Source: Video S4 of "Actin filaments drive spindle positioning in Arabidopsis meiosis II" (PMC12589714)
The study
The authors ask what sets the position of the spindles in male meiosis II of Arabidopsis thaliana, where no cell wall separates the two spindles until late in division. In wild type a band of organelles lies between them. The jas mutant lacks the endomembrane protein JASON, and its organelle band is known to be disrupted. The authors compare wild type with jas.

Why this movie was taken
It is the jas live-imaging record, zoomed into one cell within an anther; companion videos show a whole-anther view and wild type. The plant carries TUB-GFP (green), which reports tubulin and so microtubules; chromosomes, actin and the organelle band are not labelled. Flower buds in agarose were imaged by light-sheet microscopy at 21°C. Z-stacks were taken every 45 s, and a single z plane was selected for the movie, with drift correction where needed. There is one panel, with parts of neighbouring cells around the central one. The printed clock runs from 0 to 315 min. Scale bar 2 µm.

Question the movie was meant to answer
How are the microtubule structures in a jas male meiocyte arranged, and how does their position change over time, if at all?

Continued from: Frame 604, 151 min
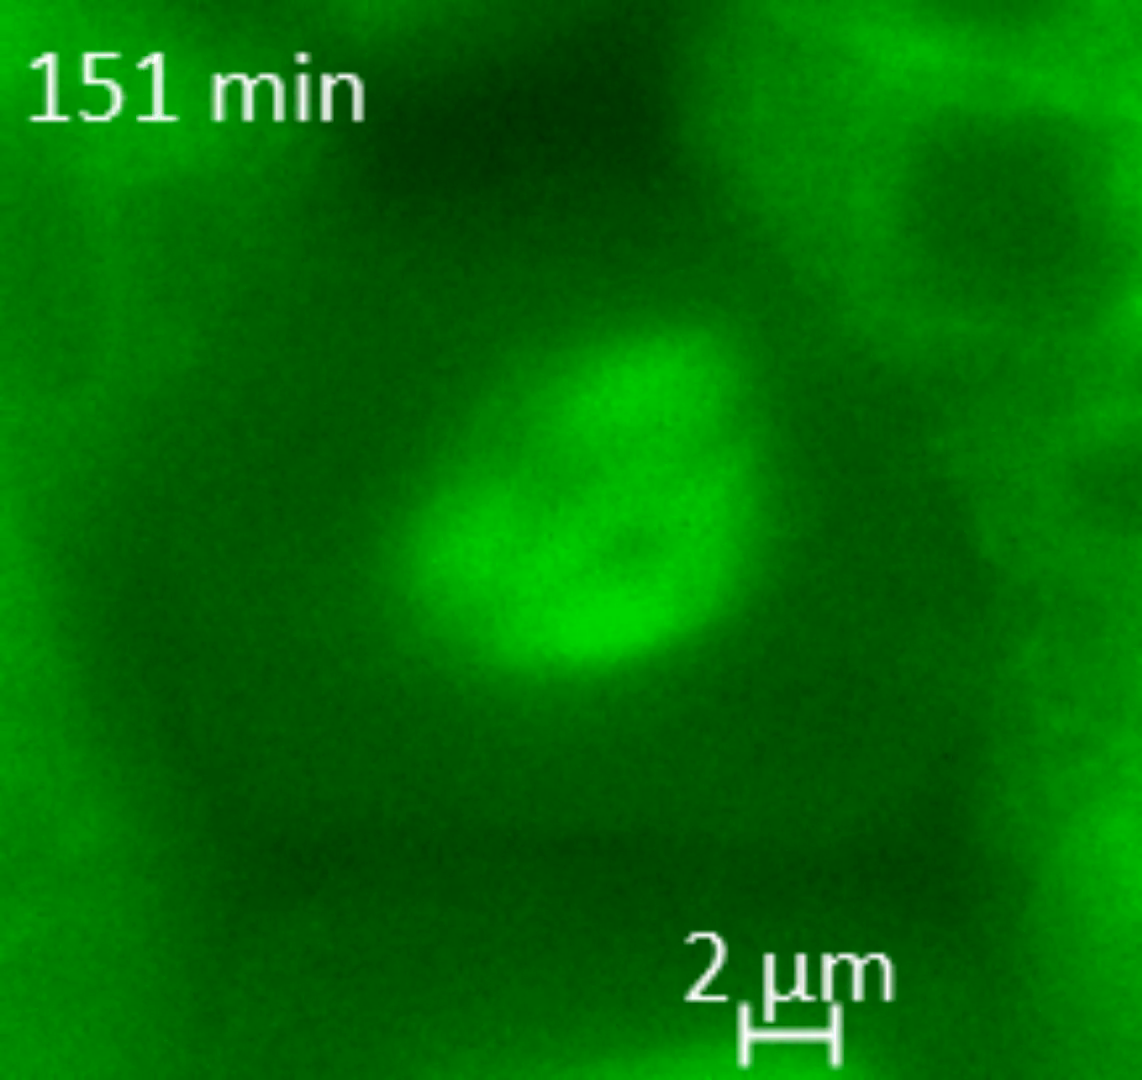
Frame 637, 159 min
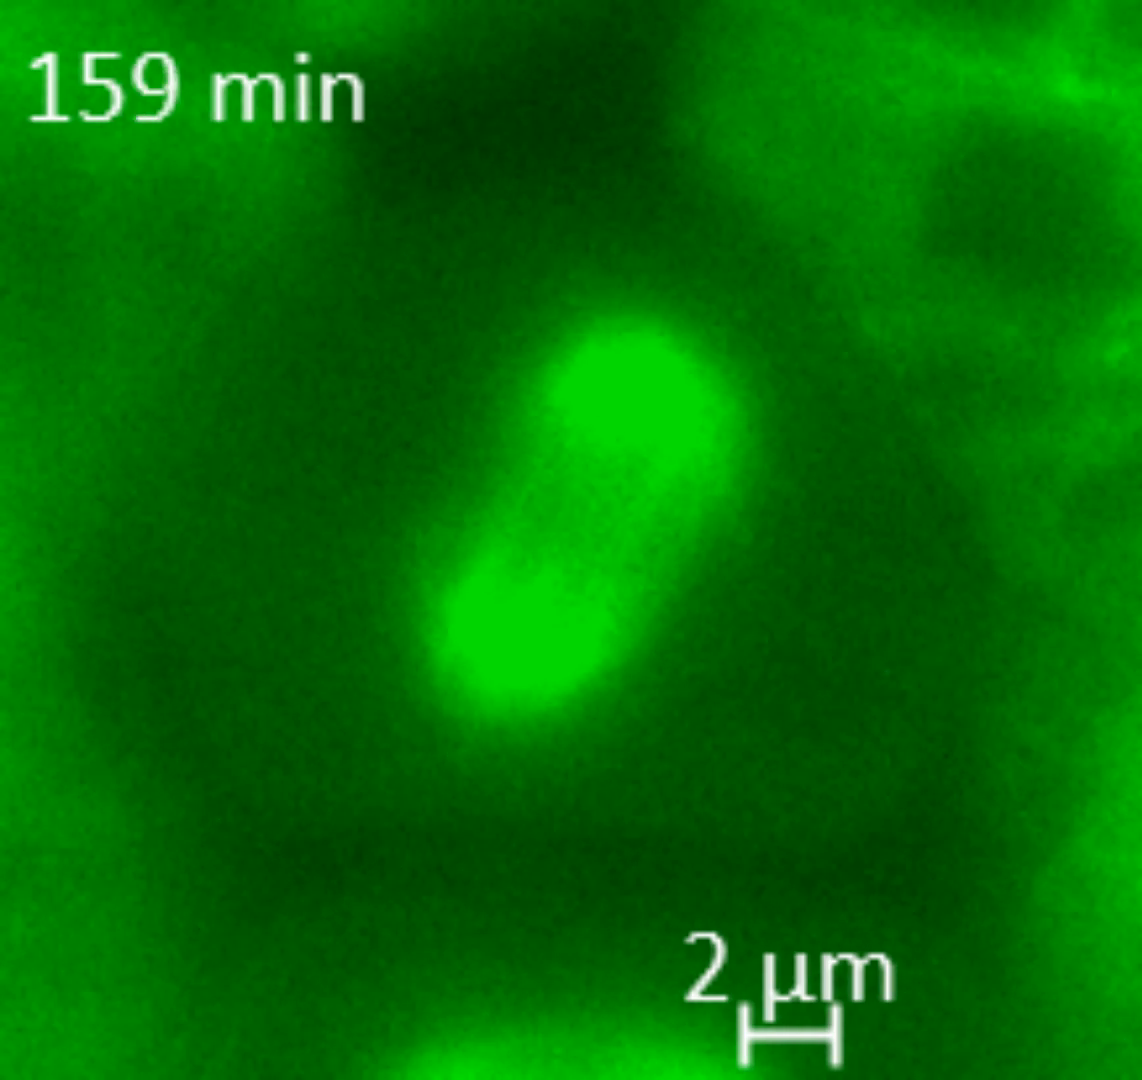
The meiocyte has resolved its joined microtubules into one bipolar array and probably entered anaphase II in that shared spindle. The possible multipolar state at 151 min was transient: by 156 min the two dense regions at the array's base had coalesced, while the opposite end also brightened. Pole-focusing motors, such as kinesin-14s, probably gathered these foci.

The last step was fast. Between 158 and 159 min the dense ends moved from about 4 to 5 µm apart as the bulging side bundle was lost or drawn in, leaving a slimmer dumbbell with a weaker, fibrous middle. Neighbours alongside did not brighten, supporting local assembly or compaction. This resembles the end of meiosis I: kinetochore fibres shortening toward the poles and midzone sliding could produce it.

If so, chromosomes from both sets are moving to two shared poles instead of four, a route to unreduced nuclei. The dense ends could instead be the original spindles re-separating, but their formation from a merged base makes this less likely.

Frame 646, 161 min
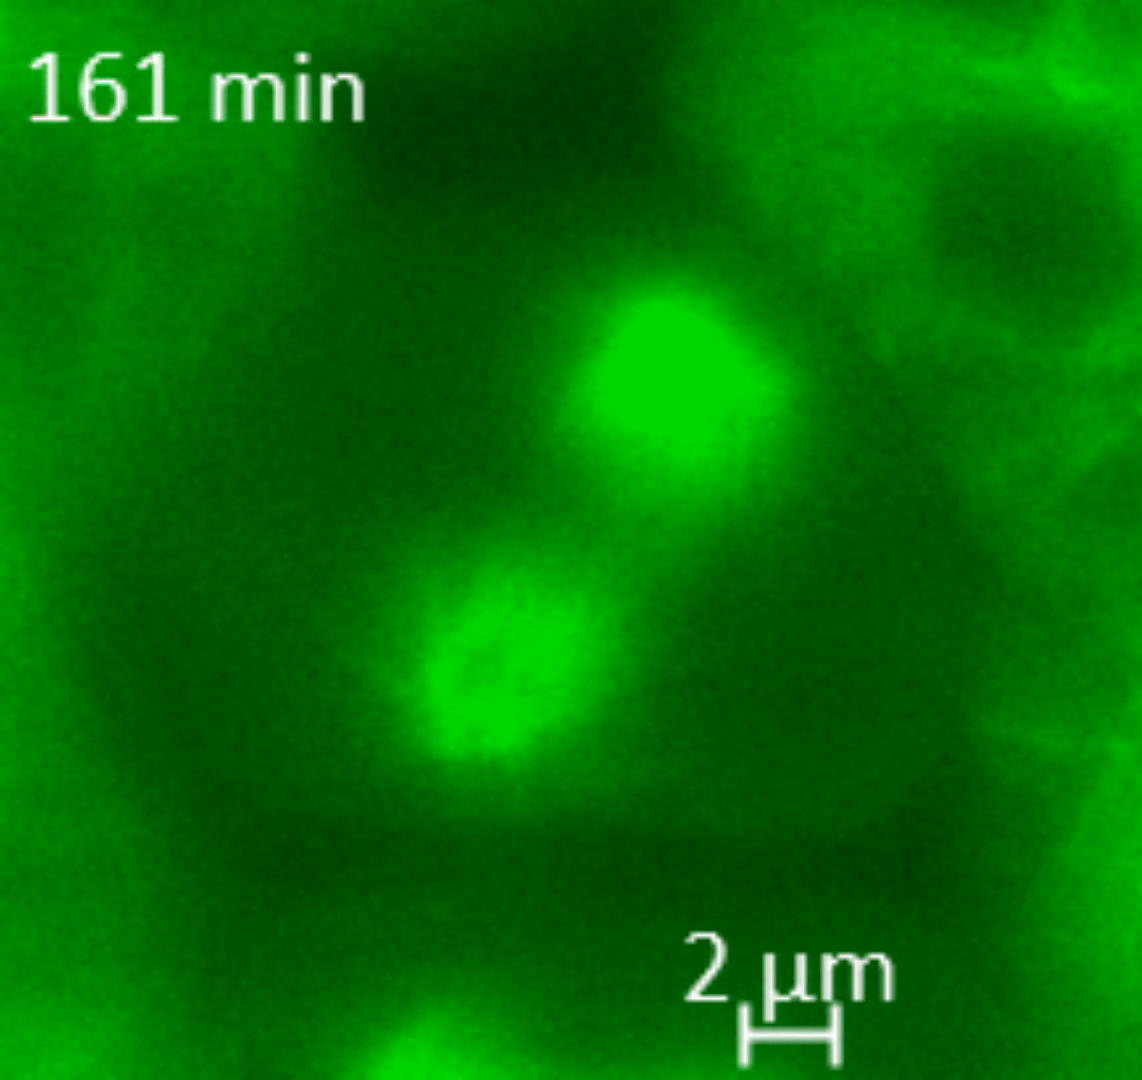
The meiocyte is driving the two ends of its shared array apart and clearing the microtubules between them, as expected of advancing anaphase II. The dense masses move from about 5 to 7 µm apart in roughly two minutes, nearly 1 µm per minute. The fibrous middle thins first along one side, and by 161 min only a faint strand remains.

The masses may be shortening kinetochore fibres drawing chromatids to two common poles, while sliding or pole pulling separates the ends. Freed tubulin could feed an interzonal array next, but none is visible yet, unlike the dense middle seen after meiosis I.

The lower mass has also loosened and shows a weaker centre, perhaps early chromosome exclusion of tubulin or a slight focus change, while the other mass stays saturated.

Loss of the bridge would also fit the two original spindles re-separating, so anaphase remains an inference. An interzonal array between two new nuclei would support it; four nuclei would not.

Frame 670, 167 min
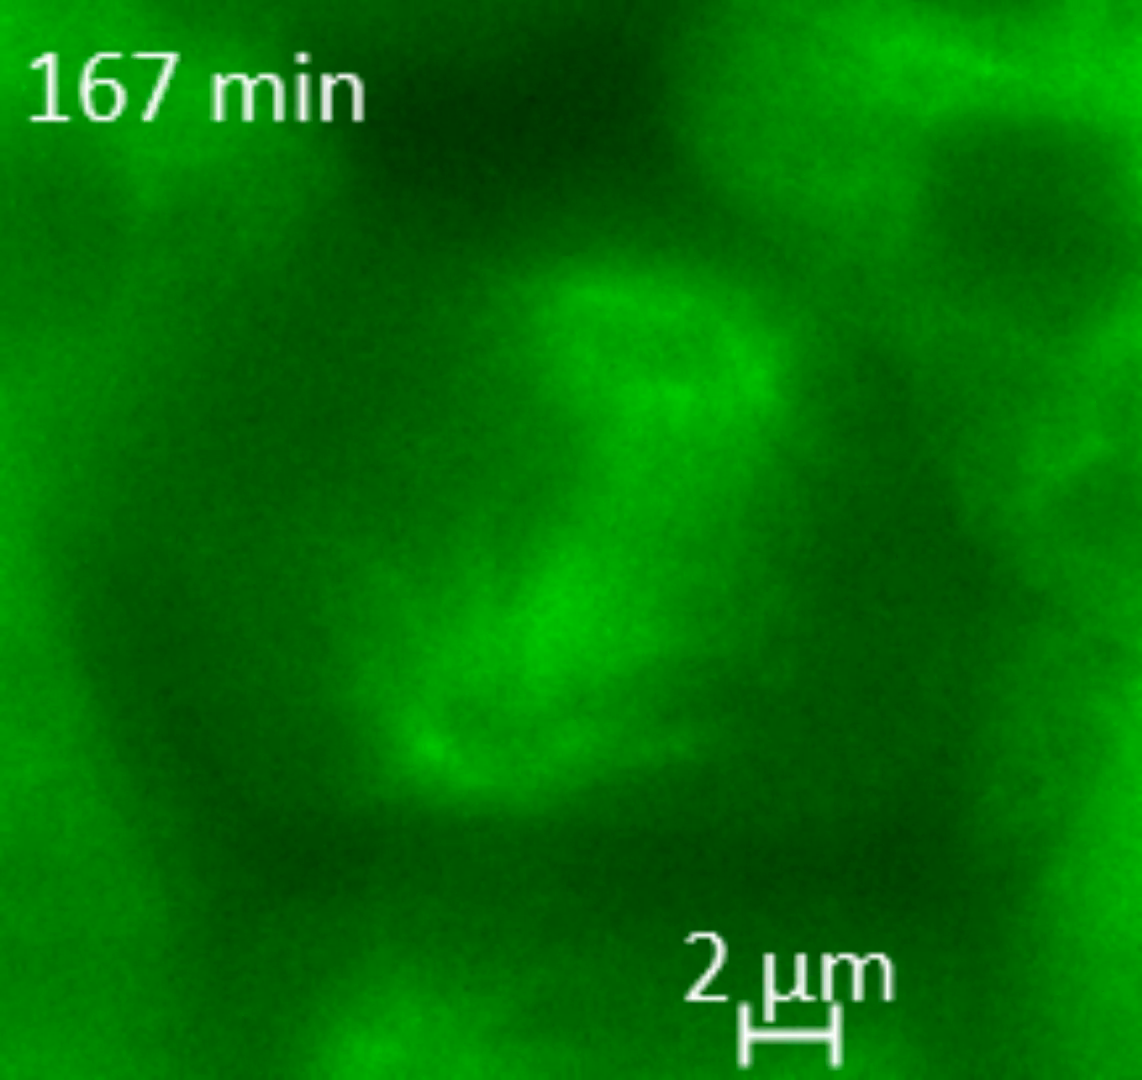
The meiocyte has probably finished anaphase II and is re-forming two nuclei, entering telophase II. Until 162 min both ends stayed dense, with the lower one brightest on its inner side. By 164 min these masses had lost their saturation and a continuous bridge of microtubules joined them. Tubulin-poor pockets, begun at the lower end and clear at the upper by 167 min, are now rimmed by microtubules about 8.5 µm apart. Fine fibres also reach from the pocket edges into the cytoplasm.

As after meiosis I, the pockets are probably chromosome sets excluding tubulin as new envelope forms. Falling CDK activity would dismantle the spindle and favour interzonal and nuclear-surface arrays, although this bridge is weaker than its meiosis I counterpart.

One array between two pockets supports division through a shared spindle over re-separation of the originals. A plane shift could contribute to the sudden dimming, and other nuclei could lie outside this plane, so two final products remain unproven.

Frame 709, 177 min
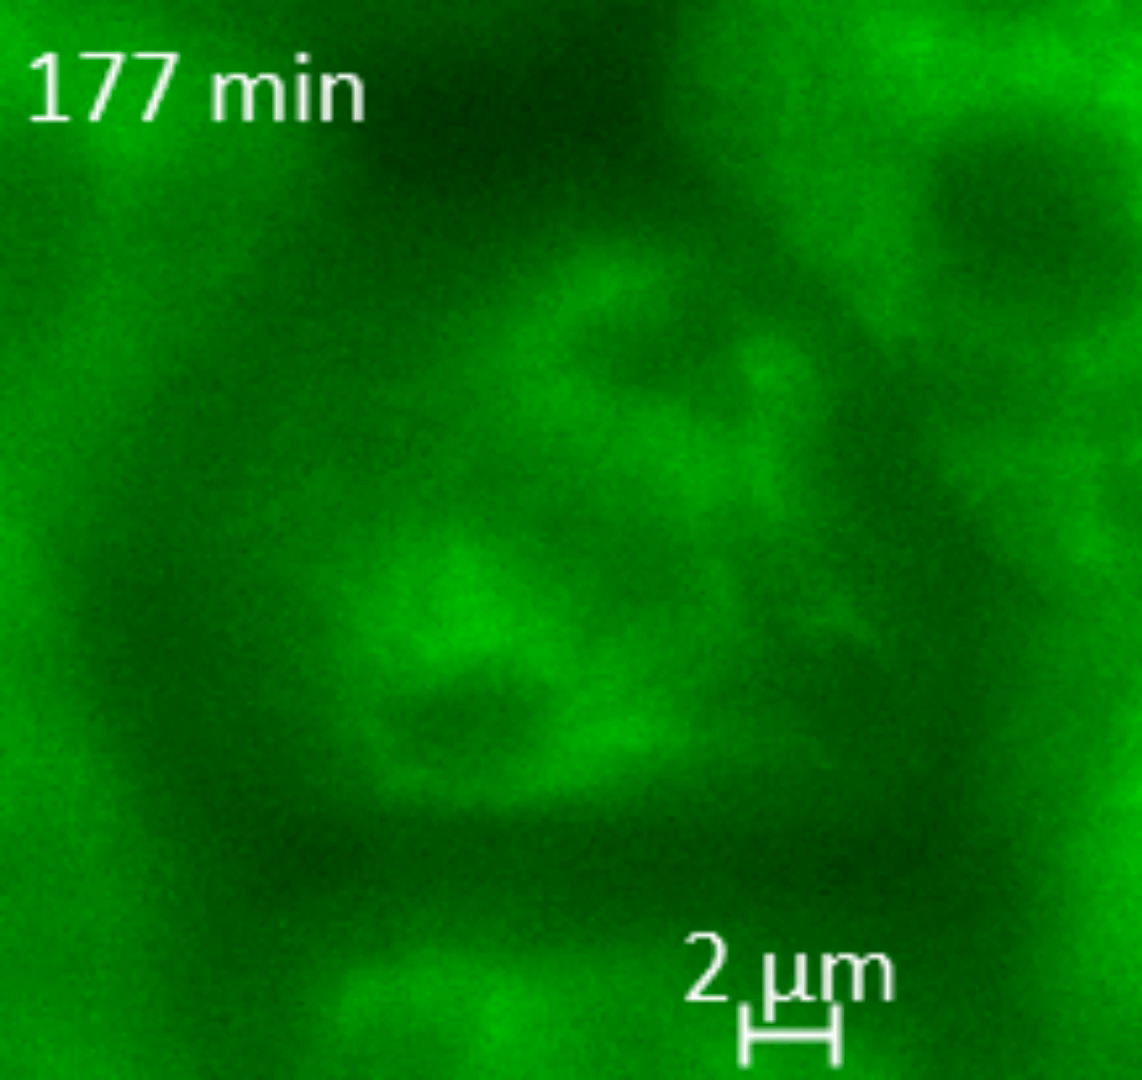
The meiocyte is dismantling the array between its two new nuclei and shifting microtubules to their surfaces, as expected late in telophase II. The narrow bridge first spread: by 170-172 min its bundles had splayed into a broad sheet, with fibres arching out along one flank. By 174 min this had loosened, and by 176-177 min its middle had thinned into a tubulin-poor zone, leaving denser microtubules on the nuclear sides facing it.

Widening followed by central loss resembles phragmoplast expansion. Other Arabidopsis meiocytes also broaden the central microtubules into a phragmoplast-like structure as radial arrays form around the new nuclei (PMC6559805), so both processes may contribute. No wall is evident.

The pockets have enlarged to about 3 µm and become darker, supporting sealed envelopes importing protein while excluding tubulin. They remain 9-10 µm apart, so the nuclei are not rejoining. No third or fourth nucleus appears, but this is weak evidence for a two-nucleus outcome, because one plane often misses some of the nuclei in a normal tetrad. The single array that lay between the pockets is the stronger clue.

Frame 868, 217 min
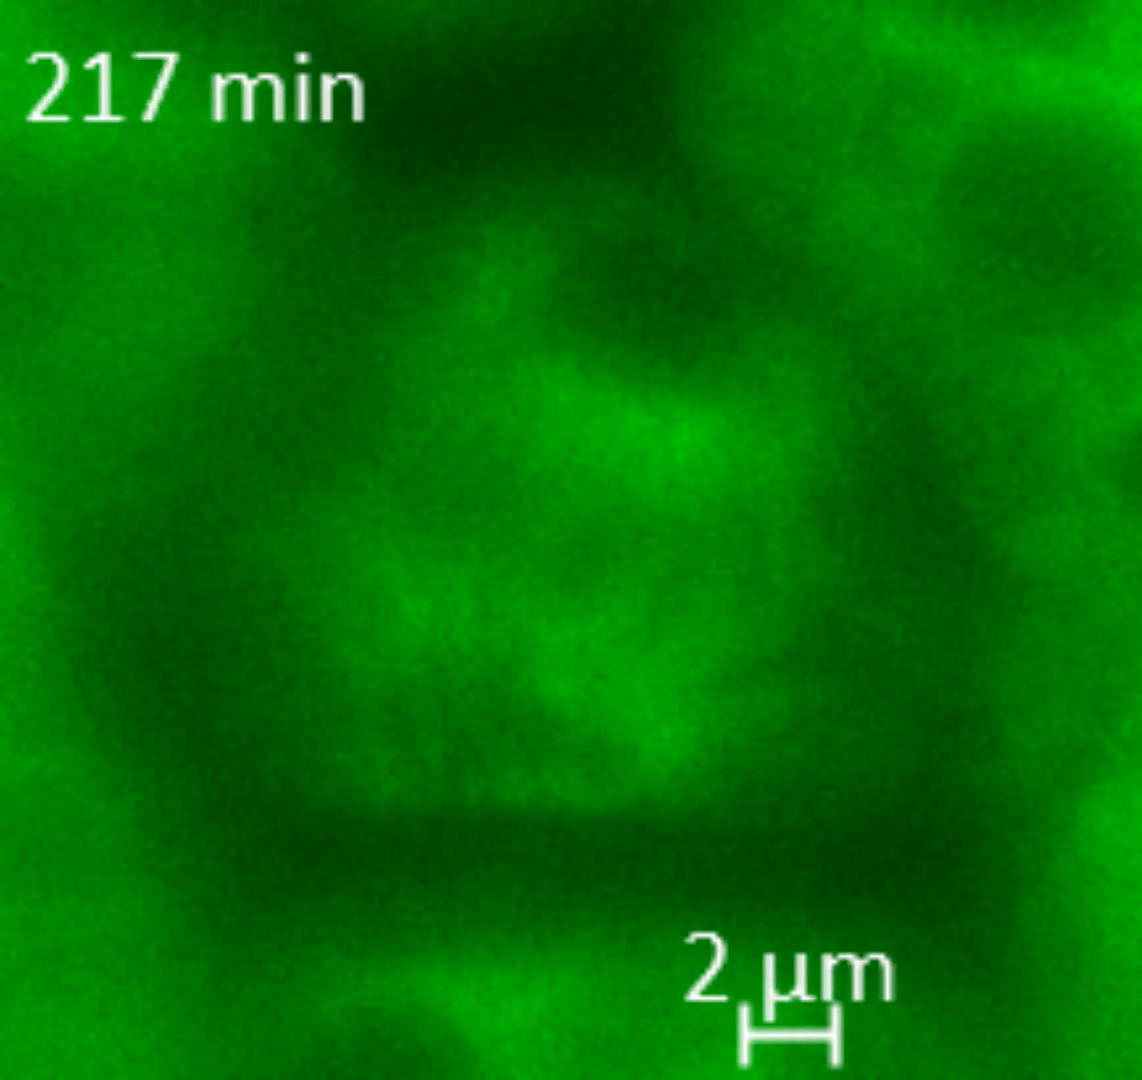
The meiocyte has spent these 40 minutes enlarging its two nuclei and rebuilding a shared microtubule network between them, with no sign of a further division. Growth came first: by 191 min both tubulin-free pockets had widened from about 3 to 4 µm, consistent with import through sealed envelopes, while dense TUB-GFP capped the nuclear sides facing each other.

From about 197 min these caps spread into the space between, filling most of the tubulin-poor zone left by the interzonal array. One bundle beside the lower nucleus reached toward the cell edge around 203-210 min, then was lost, so the network is still turning over. This favours the radial-array reading at 177 min over a persistent phragmoplast. In other meiocytes, such arrays meet midway between nuclei and help place the division walls; no wall or furrow is evident here.

The nuclei remain about 9-11 µm apart. From about 212 min the lower nucleus loses its dark outline and microtubule signal covers its place, while its sister stays dark and clear. That one-sided loss suggests that the lower nucleus shifted partly out of this plane, rather than a loss of focus across the cell. Still no third or fourth nucleus appears in this plane, which fits a two-nucleus outcome but cannot prove it.

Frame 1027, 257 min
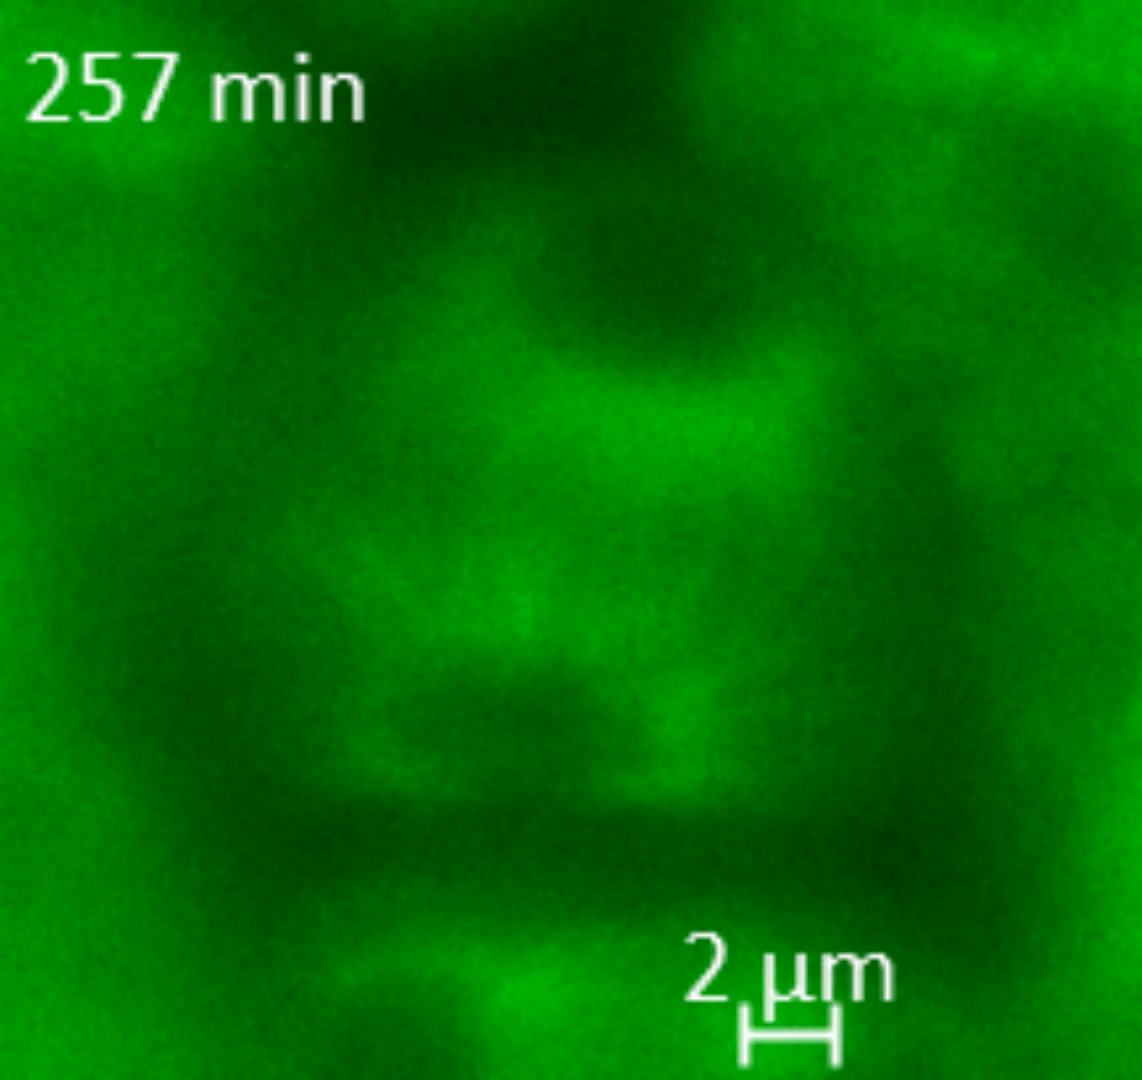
The meiocyte keeps its two nuclei apart while their microtubule network slowly remodels, with no third division and no visible start of cytokinesis. The lower nucleus regains a clear outline from 224 min and widens in this plane from about 3 to 5 µm by 236-243 min, mostly holding that width afterwards. Import through its sealed envelope probably contributes, but its reappearance after fading at 217 min suggests that part of this is the nucleus moving back into the plane. It lies flattened near the cell edge, with its centre still 10-11 µm from its sister's.

Microtubules persist on the facing nuclear sides. Fine fibres fan from the lower nucleus toward the cell edge at about 224-243 min, then become less distinct, consistent with continued radial-array turnover. The zone between the caps is only about 10% weaker, and no wall or furrow crosses it.

The two nuclei have now kept apart for about 90 minutes, so this is a settled state rather than a pause before they rejoin. It fits a dyad-like outcome after spindle fusion, but persistence alone cannot show how many nuclei lie in unseen planes or what chromosomes they hold.

